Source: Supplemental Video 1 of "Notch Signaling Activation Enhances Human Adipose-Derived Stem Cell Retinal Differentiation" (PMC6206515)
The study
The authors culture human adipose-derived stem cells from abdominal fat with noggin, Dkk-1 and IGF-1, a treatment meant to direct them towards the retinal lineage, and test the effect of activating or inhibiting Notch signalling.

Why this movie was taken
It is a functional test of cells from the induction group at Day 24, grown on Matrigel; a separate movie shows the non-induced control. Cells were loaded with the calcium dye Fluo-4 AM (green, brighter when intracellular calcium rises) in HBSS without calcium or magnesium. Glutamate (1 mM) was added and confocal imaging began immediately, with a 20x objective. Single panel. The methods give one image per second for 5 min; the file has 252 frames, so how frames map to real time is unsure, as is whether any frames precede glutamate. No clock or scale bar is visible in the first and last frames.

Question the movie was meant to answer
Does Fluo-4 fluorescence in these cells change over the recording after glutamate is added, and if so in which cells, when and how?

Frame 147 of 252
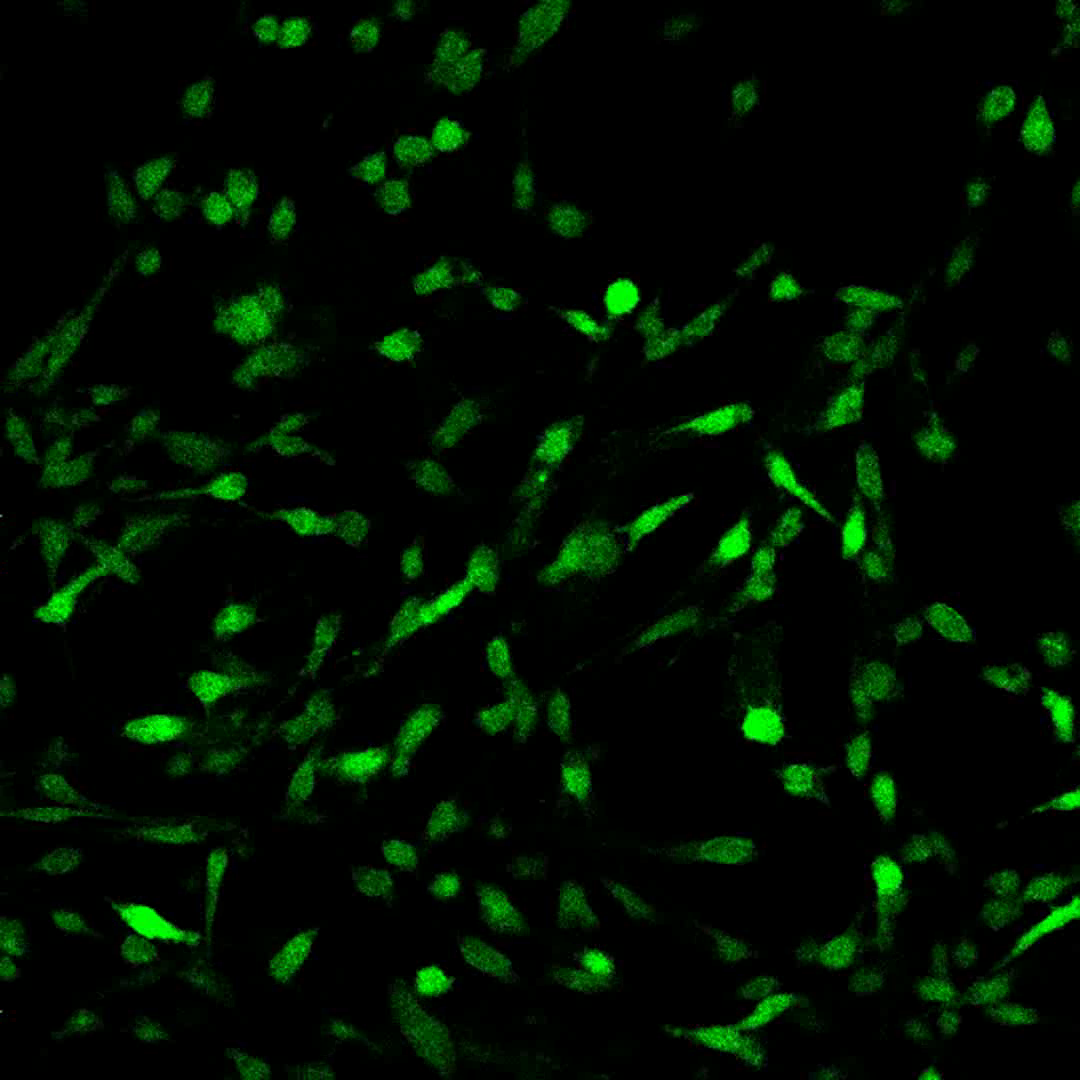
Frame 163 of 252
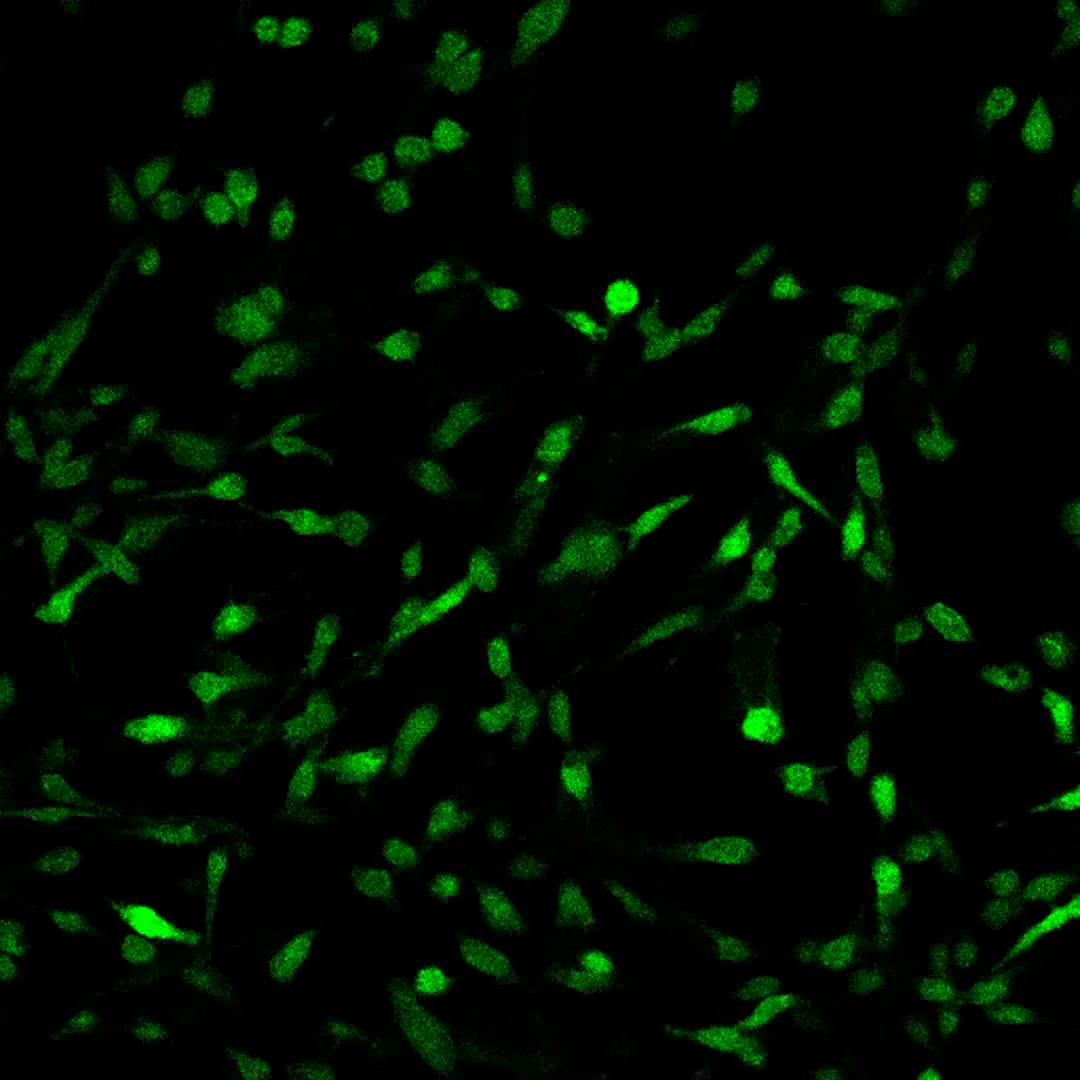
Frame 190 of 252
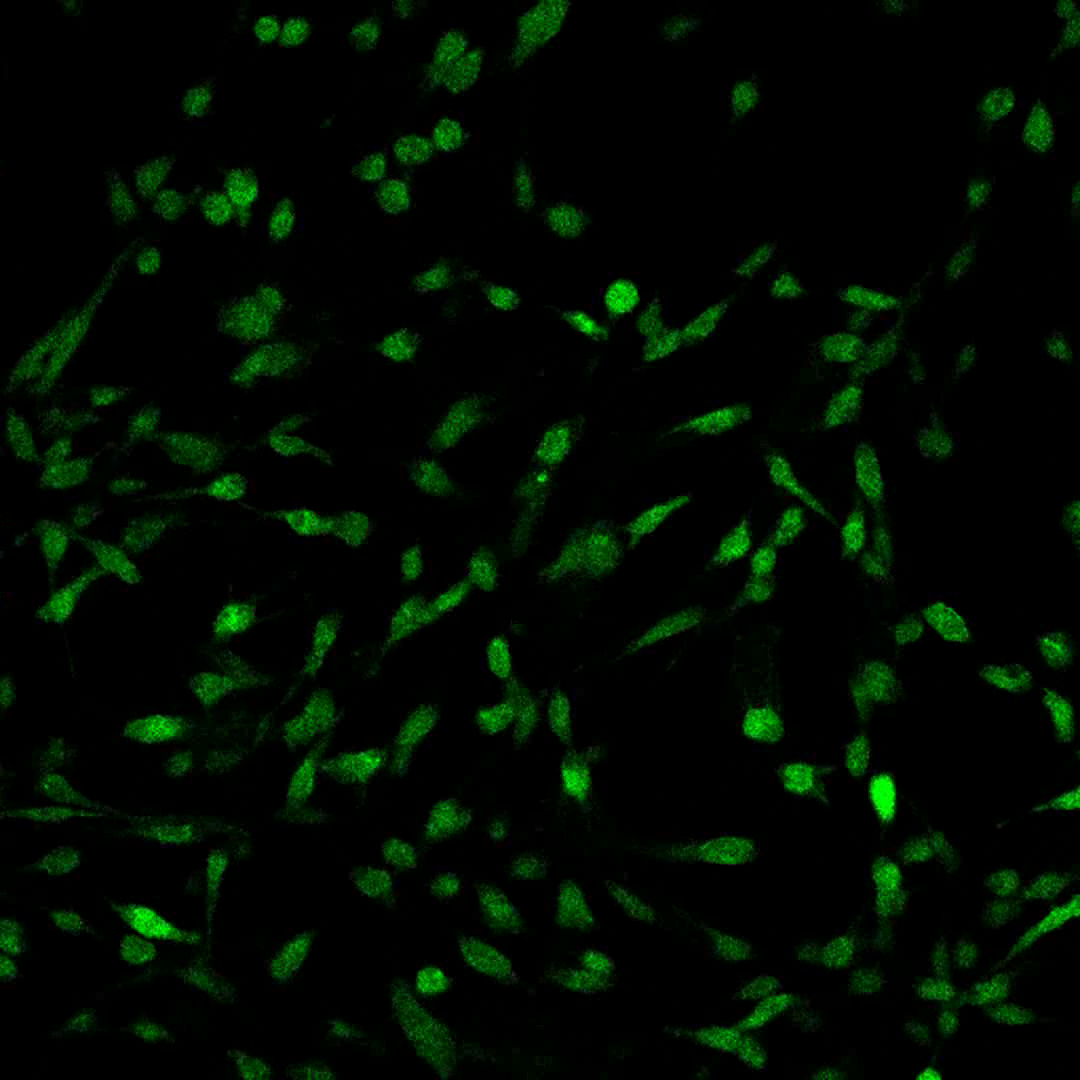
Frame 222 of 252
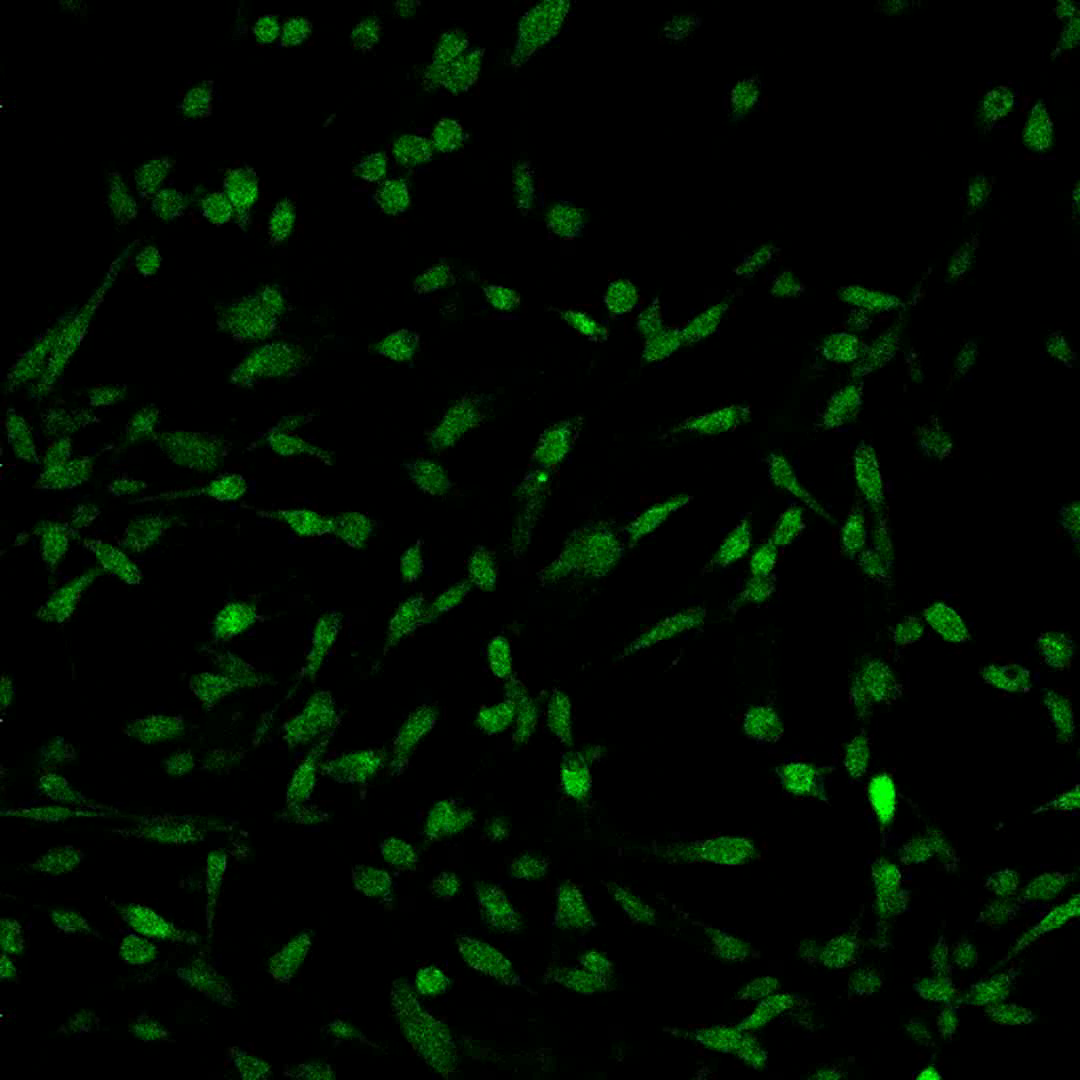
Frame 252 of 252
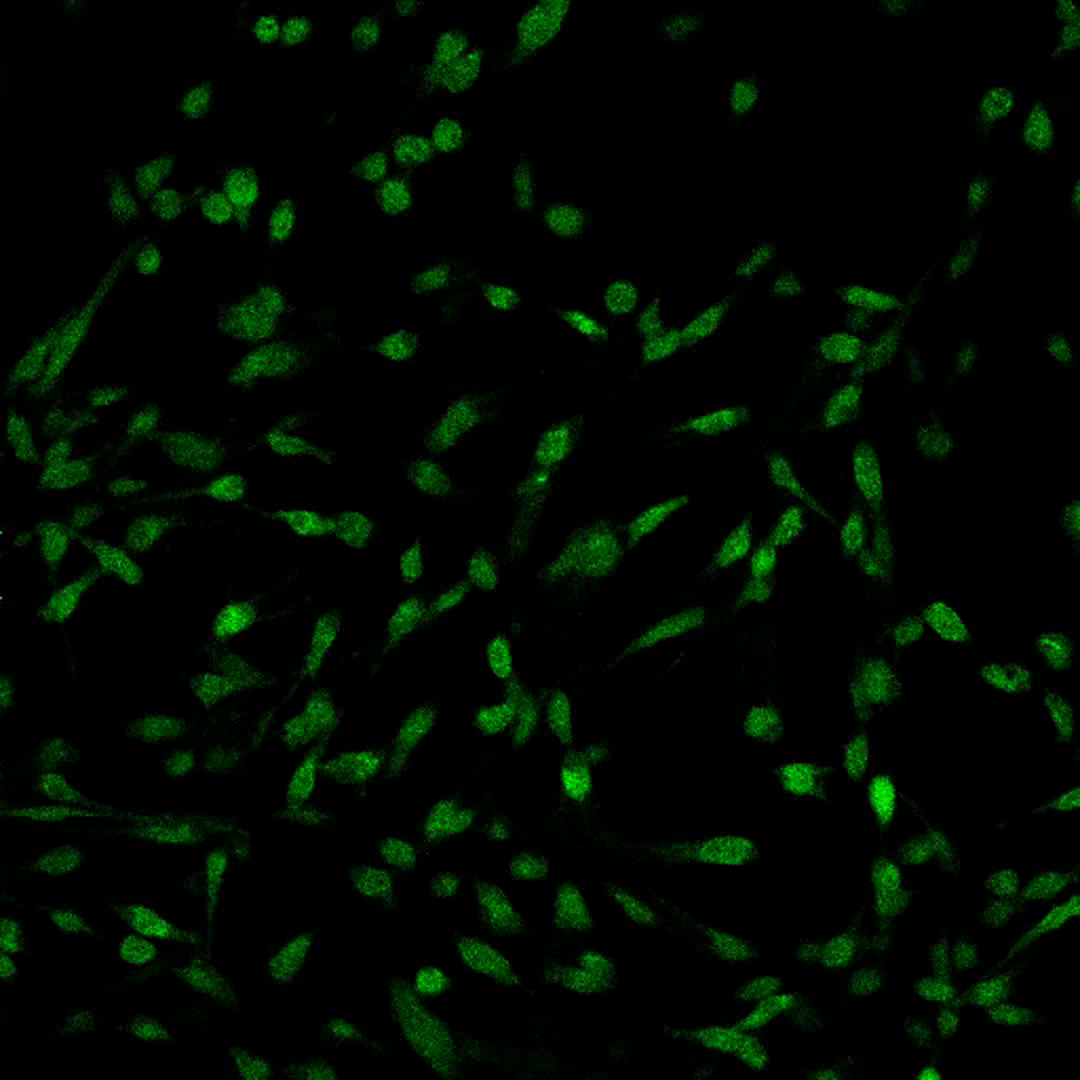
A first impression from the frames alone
One cell makes a second, slower and larger calcium rise after the population has mostly recovered. Seen: this cell is very faint at the start and fires by frame 49. It slips and levels off, then climbs again from about frame 163, stays saturated around frames 200-215 and falls below saturation by frame 252. Its chain neighbours do not rise with it. Established: a second release needs releasable calcium, and without added external calcium refilling should be limited. Inference: it may have reused its own cleared calcium, had residual calcium nearby, or temporarily lost calcium control. The slow, near-symmetrical rise and fall differs from the steep first responses, so a different mechanism is possible.

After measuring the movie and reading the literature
Two cells flare again after answering glutamate
In one movie of stem-cell-derived cells given glutamate, most responding cells brightened once with a calcium dye and faded, but two well-separated cells brightened slowly a second time and began to fade again; why they did so was not tested.

Neither the cause of the second rise nor its calcium source can be tested here: there is no z-stack, calcium chelator, store blocker, viability dye or second induced recording. What can be tested is whether it is there.

It is. Most responding cells brighten once, then decay over about a minute. The reader's pear-shaped cell jumps in frames 47-49, peaks near frame 77, levels off at frames 148-158, climbs from about frame 163 to a second peak near frame 204 and loses about two-thirds of that climb by the end. The climb is over 40 times the trough noise.

The account needs correcting. The cell is not alone: another, cut by the bottom edge 280 pixels away, fires at frame 42, fades to frame 157 and rises again to frame 215. That makes two cells: 1 of 126 segmented responders plus one edge cell. A third site re-rises but has not turned over by the last frame, and a few cells show small early double peaks, so repeat rises are not sharply confined to two. The second event is larger only in the first cell's summed signal; its top is no brighter, and in the edge cell it is smaller. More than a tenth of first responses rise as slowly, and widths match, so shape gives no case for a separate mechanism.

Movement counts partly against a pure calcium reading. The first cell slides, grows about a tenth and brightens unevenly. But it fades again while its centre stays still; the edge cell rises and falls with little change of outline; none of 23 neighbours rises. I put a true calcium transient at about 70%.

The two second rises begin two frames apart but reach half-height eight frames apart and peak eleven apart, and their order is reversed from the first response. I do not claim synchrony.

The nearest paper opened shows undifferentiated fat-derived stem cells oscillating slowly and spontaneously. What remains new is two examples in induced cells, after glutamate, without added calcium. Repeats would be harder to sustain there, though mesothelial cells recycle their own calcium when membrane flux is blocked. No EGTA is mentioned, so residual calcium is a simple alternative, and without a no-glutamate recording the second rise may be spontaneous.

The source paper's traces each show one main peak, and its heat maps stop before this event. The control movie shows no second peak at 25 sites, but its signals are too weak for that to count for much. This is a modest, unreported example of a known behaviour.

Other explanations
1) Movement into the confocal plane or shape change (about 20% alone in A; probable contributor). FOR: A slides about 4.5 px between frames 104-112 and 246-252 (field median 1.7), its area is about 10% greater late at matched brightness, its lower and left parts brighten most; other lower-centre cells emerge slowly from black. AGAINST: those stay bright or keep rising, whereas A falls while its centre holds within about 1 px in frames 204-252, and B behaves similarly with little outline change. No z-stack, so not excluded. 2) Overlapping second cell (about 7%). FOR: uneven gain (ratio 10-90% 1.03-1.46; increment correlates only 0.11 with the earlier map). AGAINST: profile r=0.99 trough versus early rise, 85% of the gain inside the old mask, no second outline seen. 3) Whole-field illumination, focus or codec change (<2%): neighbours and non-responders flat; keyframe jumps recur every 12 frames. 4) Loss of calcium control or dying cell (about 10%): incomplete recovery for, later fall against; no viability dye. 5) Signal shared by A and B (about 5%). FOR: 10% points 2 frames apart. AGAINST: half-rises differ by 8 and peaks by 11 frames; B fired first initially but repeats later; cells between them do not rise. Two cells cannot establish synchrony.

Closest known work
NEAREST: PMC4999807 (opened): human adipose MSCs show asynchronous slow spontaneous Fluo-4 oscillations, 82 +/- 96 s apart, gradual onset; only 11% did not oscillate; it cites Kawano that stores should not refill without external calcium. Same: cell type, dye, slow repeated rises. Left as new: only two examples in retinal-induced cells, after glutamate, in nominally calcium-free bath. PMC8533133 (opened in passages): slow spontaneous ASC oscillations, altered by differentiation. PMC4653679 (opened in passages): mesothelial cells in zero calcium do not oscillate (a single transient in a few), but oscillate slowly when membrane calcium flux is blocked. PMC4580325 (opened in passages): HeLa/HEK agonist responses are transient, sustained or oscillatory by density. PMC3893197 (opened in passages): mGluR-dependent store-based slow oscillations in striatum. PMC4637909 (opened in passages): same protocol in periodontal cells with Ca-free HBSS and glutamate; no second rise mentioned in passages; figure not seen. PMC10668113 (opened): no match for glutamate or calcium. Kawano's original papers were not opened.

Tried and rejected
Whole-field drift, keyframe artefact and illumination change: rejected. Uniqueness of A: my segmentation suggested it, a segmentation-free map refuted it. Cell B drifting into the field: outline top stays at rows 1069-1070 from frame 90. General second firing of early responders: not supported; in the listed part of a check (output truncated) only A and B re-rise strongly. Other late maxima (for example 528,867; 485,958) are slow rises with no turnover. The third candidate (150,528) was not examined frame by frame. First regional trace script failed, rerun in a check. Fixed bright dot as illumination control failed: the box missed it. Synchrony between A and B was not tested statistically.

